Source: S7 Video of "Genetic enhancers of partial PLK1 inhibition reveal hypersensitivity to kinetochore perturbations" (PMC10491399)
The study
The authors use genome-wide CRISPR screens in human cells to look for genes whose loss changes how cells cope with low doses of inhibitors of the mitotic kinase PLK1, then follow selected genes by siRNA and imaging.

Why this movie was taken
It follows mitosis and the nuclei in live human hTERT RPE-1 cells treated with the PLK1 inhibitor BI2536 at its IC30 for proliferation (5 nM) plus a non-target control siRNA; it is the comparison for a movie of cells given BI2536 plus siRNA against the kinesin KIF18A. Cells express H2B-GFP (chromatin, green) and α-Tubulin-mRFP (microtubules, magenta). Single panel, spinning-disk confocal, 40X oil objective, filmed from 72 h after the first transfection and drug addition. One frame every 5.5 min, 47 frames; the printed clock runs from -82.5 to 170.5 min, with zero set by the authors at a mitotic landmark in the cell of interest. Several cells are in the field; no scale bar is given.

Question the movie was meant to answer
How does a cell with partially inhibited PLK1 go through mitosis, and what does its nuclear material look like afterwards?

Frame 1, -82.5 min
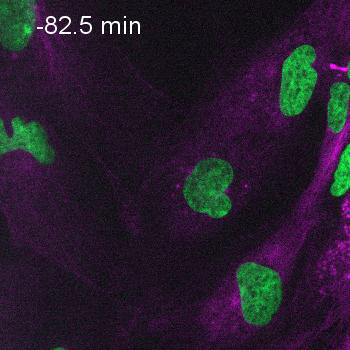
These are RPE-1 cells, a near-diploid, non-transformed human epithelial line, carrying H2B-GFP on chromatin and α-tubulin-mRFP in microtubules. In a normal division, PLK1 helps centrosomes mature and separate, strengthens kinetochore-microtubule attachment, and later promotes cytokinesis. The chromosomes align, the spindle checkpoint is satisfied, and each daughter rebuilds one smooth nucleus. Here 5 nM BI2536 only partly blocks PLK1, so the test is whether cells still align and segregate their chromosomes, how long that takes, and whether the nuclei that re-form are intact. With control siRNA, KIF18A should still be present to restrain chromosome movements at the metaphase plate.

At this point the cells with clearly visible nuclei are in interphase: their chromatin is finely textured and enclosed in sharp-edged nuclei, and no spindle is visible. The central cell has a deeply notched nucleus. Two tubulin foci flank it, but fainter ones lie around it too, so they cannot simply be read as a separated centrosome pair; some may be clumps of the tubulin reporter. No condensation is evident yet. Another cell has a strongly lobed nucleus; such shapes may record earlier faulty divisions under the drug, but this frame cannot show their origin. A short, dense tubulin bar between cells at the field's edge is probably a midbody bridge left by a recent division.

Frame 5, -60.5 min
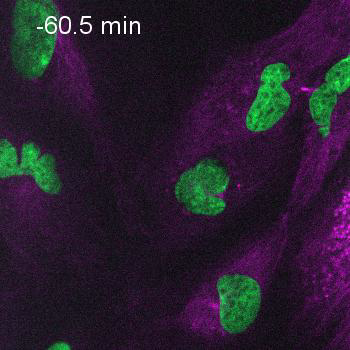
The central cell stays in interphase, probably G2, for these 22 minutes. Its H2B-marked chromatin remains finely textured without resolving into condensed threads, and the nucleus still excludes tubulin, whose signal over the chromatin holds at about three-quarters of that in the surrounding cytoplasm. The notch narrows into a deep cleft with tubulin signal inside it, so microtubules probably run through this fold and may help hold it in. The tubulin foci around the nucleus come and go, perhaps by leaving the focal plane, and none grows into an aster. The microtubule build-up expected as PLK1 matures centrosomes for mitosis is therefore not yet evident, and the foci give no secure sign of where the centrosomes are.

Neighbouring interphase nuclei change shape as their cells shift position: one develops a waist, and another draws out a small bud at its tip. Irregular nuclear shape here can therefore arise without mitosis, probably through cytoskeletal forces, which weakens the earlier idea that lobing records faulty division. The probable midbody bridge persists, though it looks thinner and dimmer by the end.

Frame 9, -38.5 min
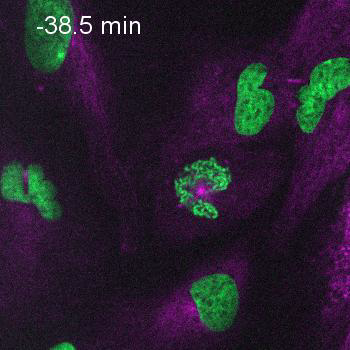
The central cell enters mitosis and opens its nucleus during these 22 minutes. Its chromatin is still largely interphase-like at -55, turns granular by -49.5, and resolves into condensed threads by -38.5, so partial PLK1 inhibition has not blocked entry. Tubulin is still kept out of the chromatin region at -44 but fills it by -38.5, so the envelope's barrier fails between these frames, although no envelope marker confirms it. The authors' films of other cells place envelope breakdown at the same step. The chromosomes keep the old notched shape as a horseshoe, with one clump beside it from the former lower lobe.

Tubulin brightens from -44 into a single aster inside the cleft, fitting centrosome maturation with residual PLK1 activity. The foci outside the nucleus do not grow, so they are probably not the spindle-forming centrosomes. One aster may mean an unseparated centrosome pair, as strong PLK1 inhibition produces, or two poles stacked along the viewing axis; this plane cannot distinguish them.

The neighbour's nuclear bud is drawn back in without mitosis, showing that such shape changes can be reversible.

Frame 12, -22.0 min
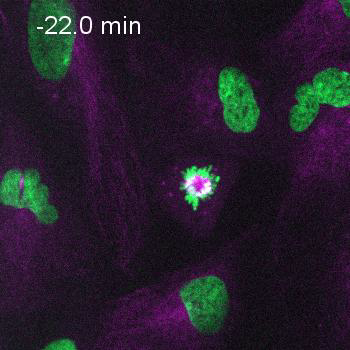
The central cell moves through prometaphase, and its microtubules capture the chromosomes. Between -38.5 and -33 min the horseshoe collapses into a compact rosette, with chromosome arms splayed outward around a much brighter tubulin aster. With the nuclear barrier already open at -38.5, this abrupt gathering is probably microtubules reaching kinetochores, with dynein drawing the chromosomes inward. The tubulin haze also draws in around them, consistent with mitotic rounding.

The rosette then changes slowly. By -22, chromatin and tubulin overlap in a ring around a tubulin-rich centre, and a few chromosomes still project outward. The tubulin mass, round until -27.5, is now slightly oval. No distinct second pole has appeared beside the first, so the spindle is either monopolar, from failed centrosome separation, or bipolar and viewed end-on. The tighter ring would fit an end-on spindle, and the oval shape poles beginning to part, but neither is proved.

The probable midbody bridge fades from view by -22, through either disassembly or loss of focus. Meanwhile the adjacent interphase nucleus opens its deep notch, another reversible shape change.

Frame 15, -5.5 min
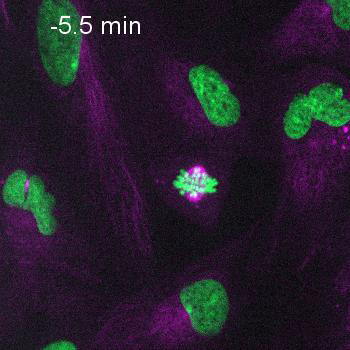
The central cell now has a bipolar spindle and is gathering its chromosomes at the equator, so 5 nM BI2536 leaves enough PLK1 activity for two poles. Two tubulin-rich regions face each other across the chromatin by -16.5 min. By -5.5 they cap opposite sides of a broad chromosome band. This rules out a lasting monopolar arrest. The earlier single aster was either an end-on spindle that has since turned into the plane, or a pair of late-separating poles that kinesin-5 pushed apart; one focal plane cannot tell which.

Alignment is incomplete. Much of the chromatin still lies within the spindle, with thick clumps at either end of the band, fitting late prometaphase. The spindle is about as long as that of the authors' DMSO-only cell, so it is not obviously shortened. At -5.5, 33 min after open nuclear contents were first seen, there is no anaphase, but this is not yet a delay: the DMSO-only cell parts its chromosomes 49.5 min after breakdown. Unattached kinetochores are probably keeping the checkpoint active.

The nearby lobed interphase nucleus smooths one of its constrictions, again without mitosis.

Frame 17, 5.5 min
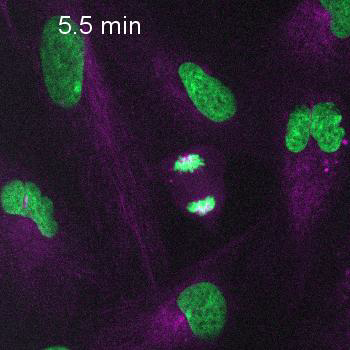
The central cell satisfies its spindle checkpoint and enters anaphase on a normal schedule. At 0 min the poles stand clear of the chromatin and the outlying clumps have drawn in, but the chromosome band is still thick, as in a loosely aligned or tilted metaphase plate; zero is the last frame before the sisters part. By 5.5 min two similar-sized H2B masses lie well apart, 44 min after open nuclear contents were first seen. The authors' DMSO-only cell takes 49.5 min on the same count and a second BI2536 cell 44, with 5.5 min between frames, so no delay is detectable here. APC/C activation has presumably freed separase to cut cohesin.

The masses are now slightly farther apart than the whole spindle was long, so the poles must also have moved outward (anaphase B) as the cell lengthened. Full PLK1 inhibition at anaphase onset blocks this elongation (PMC1853238), so it too reports residual activity. Tubulin fades at the poles and leaves only a faint haze between the masses, probably the early central spindle. No lagging chromosome or chromatin bridge is visible in this plane. The ragged edges facing the midzone are probably trailing chromosome arms, so whether each set rebuilds a single intact nucleus remains open.

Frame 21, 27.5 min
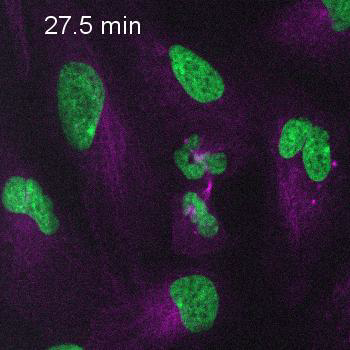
The central cell finishes dividing and its daughters begin rebuilding nuclei, but these re-form as lobed shapes. Between 5.5 and 11 min the cell pinches into two bodies and the central-spindle microtubules are gathered into one bundle, so residual PLK1 supports furrowing, probably through Ect2-RhoA. The bundle then shortens into a bright, midbody-like bridge, which still appears to link the daughters at 27.5 min.

At 11 min one chromatin mass is already cupped around tubulin on its polar side. From 16.5 min both masses open into lobes, and by 22 min their H2B signal is dimmer and smoother, as expected when chromosomes decondense and nuclei swell. By 27.5 min one daughter's chromatin curves around a tubulin-rich centre, with a small lobe that may be joined or separate; the other is elongated and indented beside tubulin. Persistent centrosomal microtubules may be shaping these clefts. No chromatin bridge is visible, so lobing need not mean missegregation. It supports the first note's idea that mitotic exit can produce such shapes, though early lobing may yet resolve.

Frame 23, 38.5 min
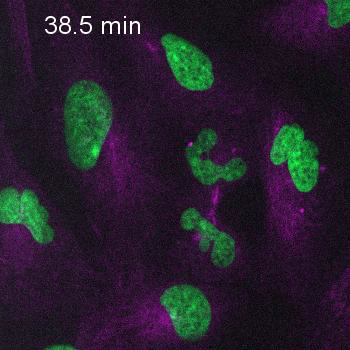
Both daughters are expanding their nuclei, and the lobing persists as they grow. H2B-marked chromatin spreads over a larger area and becomes finely textured, fitting decondensation and swelling by nuclear import through resealed envelopes. In one daughter, the small lobe left uncertain at 27.5 min is now visibly joined, so the chromatin forms one horseshoe with narrow necks rather than a separate micronucleus in this plane. The other has a narrow waist between two unequal lobes, with a small bud beside it.

The tubulin in the horseshoe's hollow largely disperses by 38.5 min, yet the hollow stays open and widens. Dense microtubules may have shaped it, but are apparently not needed to keep it open; the newly assembled envelope has probably fixed the shape. Small tubulin foci remain nearby, possibly centrosomes.

The intercellular bridge lengthens and dims as the daughters move apart, probably while respreading. It still appears to link them and contains no visible chromatin, so abscission is not evident.

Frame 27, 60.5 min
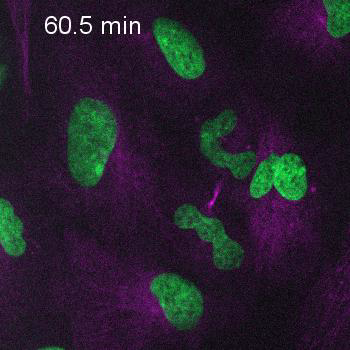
The daughters are settling into early G1 with lobed nuclei. An hour after the zero mark, the lobing is simplifying rather than resolving into ovals. In the daughter with the horseshoe nucleus, the necks broaden so that the chromatin forms a smoother, continuous C. A faint tubulin focus stays in its hollow and may be the centrosome, though other small foci lie outside the nucleus as well. In the sister, the small bud shortens from 44 min and is no longer distinct by 60.5, leaving three lobes in a chain. It was therefore probably joined to the main nucleus and absorbed as the envelope expanded, though rotation out of the plane could also hide it. No separate micronucleus is visible.

The intercellular bridge reverses its earlier dimming: between 44 and 60.5 min its microtubules condense into a shorter, sharper, brighter bar, as expected when a midbody matures. It remains free of visible chromatin, and abscission is still not evident.

The interphase neighbour contains two nuclear bodies that slide across each other: they lie partly overlapped early in this interval and are seen as two broad bodies by 60.5, again without mitosis.

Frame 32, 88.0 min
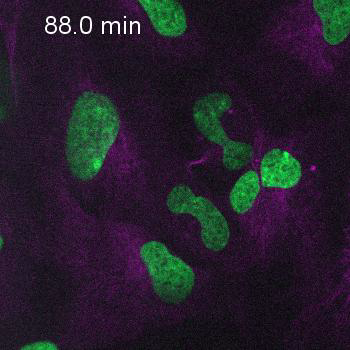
The daughters keep remodelling their G1 nuclei, but in opposite directions. In the sister, the two lobes farther from the bridge merge into one smooth bean by 82.5 min, leaving a single waist, as continued envelope expansion would allow. In the horseshoe daughter, one arm pinches to a thin neck from about 71.5 min while the rest thickens, so the earlier simplification was only partial. H2B signal still spans that neck, making it a lobe rather than a micronucleus. Local cytoskeletal forces acting on a soft, young lamina could explain both changes.

The bridge's microtubules thin and dim, and by 88 min only a faint, bent strand remains, no longer clearly pointing to the sister. Lost tension and microtubule disassembly would fit approaching or completed abscission, but a cut is not visible.

The neighbour's two overlapping nuclei move apart and are cleanly separated from 77 min, with tubulin signal between them. Two nuclei beside one tubulin-rich region fit a binucleate cell, although two closely packed cells are not excluded without a membrane marker.

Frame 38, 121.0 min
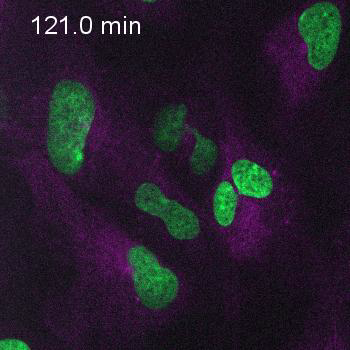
The two daughters' G1 nuclei keep diverging, and neither has become a simple oval two hours after the zero mark. In the horseshoe daughter, the neck is drawn out until only a thin H2B-marked strand links two lobes at 121 min. Tubulin lies in the adjacent hollow, so microtubules or actomyosin may be pulling or squeezing this narrow, probably lamina-poor stretch. The strand still makes this one lobed nucleus rather than a nucleus plus micronucleus, although dimming as it drifts out of focus could hide a wider connection. The sister's waist tightens briefly at 99 min, then broadens, leaving a straighter dumbbell; its constriction is therefore still reversible.

The bridge's remaining microtubules shrink to a short bar and are no longer distinct by 121 min, fitting completed abscission or midbody disassembly, but no cut is seen.

The neighbour's two nuclear bodies stay apart throughout, beside a shared tubulin-rich region. This favours a binucleate cell, though an out-of-plane link remains possible, and its origin was not filmed.

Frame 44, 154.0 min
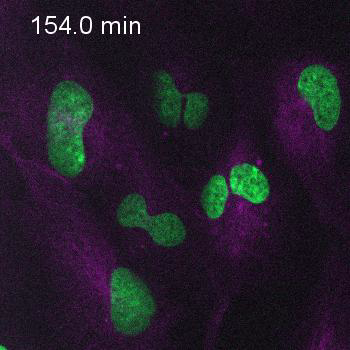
Both daughters' G1 nuclei remain lobed two and a half hours after the zero mark, and their lobes are still being rearranged. In the horseshoe daughter, the lobes swing together while staying joined. A thin H2B-marked strand, roughly half as bright above background as the lobes, links them through 143 min; it shortens as they close, and by 154 min they lie side by side across a narrow gap that chromatin still bridges at one end. The link never visibly breaks, so this is most likely one nucleus folding at its neck, although touching lobes could blur together here. The larger lobe stays tapered away from the gap, with little change in outline.

The sister's waist narrows to a short neck by about 137.5 min as the nucleus bends, undoing its earlier broadening. H2B signal still spans the neck, so this remains one nucleus. The daughters' tubulin is too faint to show what is squeezing it; actomyosin or microtubules are both possible.

An interphase neighbour smooths its notched nucleus into a teardrop within about 11 min, so a deep indentation can be quickly reversed there, while the daughters' lobing persists. The presumed binucleate cell keeps two distinct nuclei.

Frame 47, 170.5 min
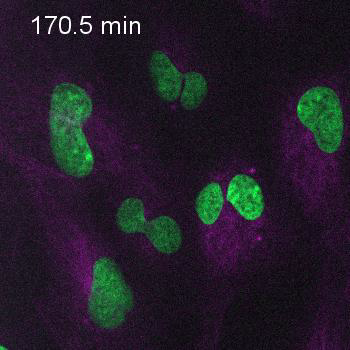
Three hours after the zero mark, both daughters are in G1 with lobed nuclei that have settled into stable shapes without rounding up. In the horseshoe daughter, the larger lobe keeps its taper and the two lobes stay pressed together across a thin cleft. H2B signal at one end of the cleft is well over half as bright as the lobes themselves, which favours a folded, narrowly joined nucleus over two separate bodies, though this plane cannot settle it. The sister keeps its dumbbell, with H2B signal still spanning the short neck.

The teardrop neighbour gains a small notch without mitosis, while the presumed binucleate cell keeps two nuclei with tubulin between them.

In this one cell, then, partial PLK1 inhibition allowed a bipolar spindle, on-time anaphase and cleavage with no visible lagging chromosome, yet both nuclei re-formed misshapen. No clearly detached micronucleus was seen. The authors' single DMSO-only division shows compact nuclei for about the first half hour after anaphase but irregular ones later, including a bud on one daughter, so the late lobing cannot be pinned on the drug; the early deep clefts are the sharper contrast.

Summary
In RPE-1 cells, microtubules from two poles capture condensed chromosomes and align them. Checkpoint release then lets the sisters part, and each daughter rebuilds a nucleus. With PLK1 partly inhibited, the central cell completed this sequence. Its notched interphase nucleus condensed from about -49.5 min, and a single tubulin aster grew in the cleft. The envelope's barrier opened between -44 and -38.5 min, when tubulin entered the chromatin region, and chromosomes gathered into a rosette by -33. Two poles were evident by -16.5 min, alignment was still incomplete at -5.5, and two separated chromatin masses appeared by 5.5. Cleavage followed by 11 min, leaving a microtubule bridge that was brightest near 60.5 and no longer distinct by 121 min; abscission was not seen directly. Both chromatin masses became lobed from 11 to 16.5 min, around or beside tubulin. As the nuclei expanded, small lobes merged but necks narrowed. At 170.5 min one daughter had two closely apposed, probably still joined lobes and the other a dumbbell.

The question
The movie answers this partly. For this cell, partial PLK1 inhibition permits entry, a bipolar spindle (-16.5 to -5.5 min), anaphase (by 5.5) and cleavage (by 11). Anaphase appeared 44 min after the first frame with an open nucleus, against 49.5 min in the authors' DMSO-only film and 44 in a second BI2536 cell, so no delay is detectable. No lagging chromosome or chromatin bridge was visible in this plane. Afterwards each daughter had a lobed nucleus (27.5, 88 and 170.5 min) rather than a smooth oval, with no clearly detached micronucleus. In the companion KIF18A-depleted BI2536 film, anaphase comes well over two hours after condensation and the daughters' chromatin is split into several bodies, including a small one at the edge, so with KIF18A present this cell fares better. With one division per condition, the films cannot show how common these outcomes are or whether BI2536 causes the lobing: the DMSO-only nuclei were compact at first but later irregular, one with a bud.

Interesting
1. The daughters' clefts formed where tubulin sat against the chromatin (11 to 27.5 min), and in the second BI2536 film one daughter also folds around a tubulin-rich centre. Persistent centrosomal microtubules may indent the reassembling nucleus; in RPE-1 cells, over-stable telophase microtubules after TPX2 overexpression give doughnut-shaped nuclei (PMC7072206). Moderately confident of the association, not of cause. Test: brief nocodazole after anaphase onset, with lamin and centrosome markers and untreated controls.

2. Necks thinned long after mitosis, to a strand at 121 min in one daughter and a short neck in the other by 137.5, so interphase forces may split a lobed nucleus. Yet the strand did not visibly break; its lobes folded together instead. Confident of the thinning; eventual splitting is a guess. Test: z-stacks with an envelope marker and nuclear-GFP photobleaching across the neck, then myosin or microtubule inhibition.

3. A neighbour carries two nuclei that touch, overlap and then separate without mitosis (cleanly apart from 77 min), beside one tubulin-rich region. It is probably a binucleate cell from an earlier failed cytokinesis, or two closely packed cells. Binucleate is likelier, with low to moderate confidence; its origin was not filmed. Test: z-stacks with a membrane marker, longer lineage tracking and centrosome counts.

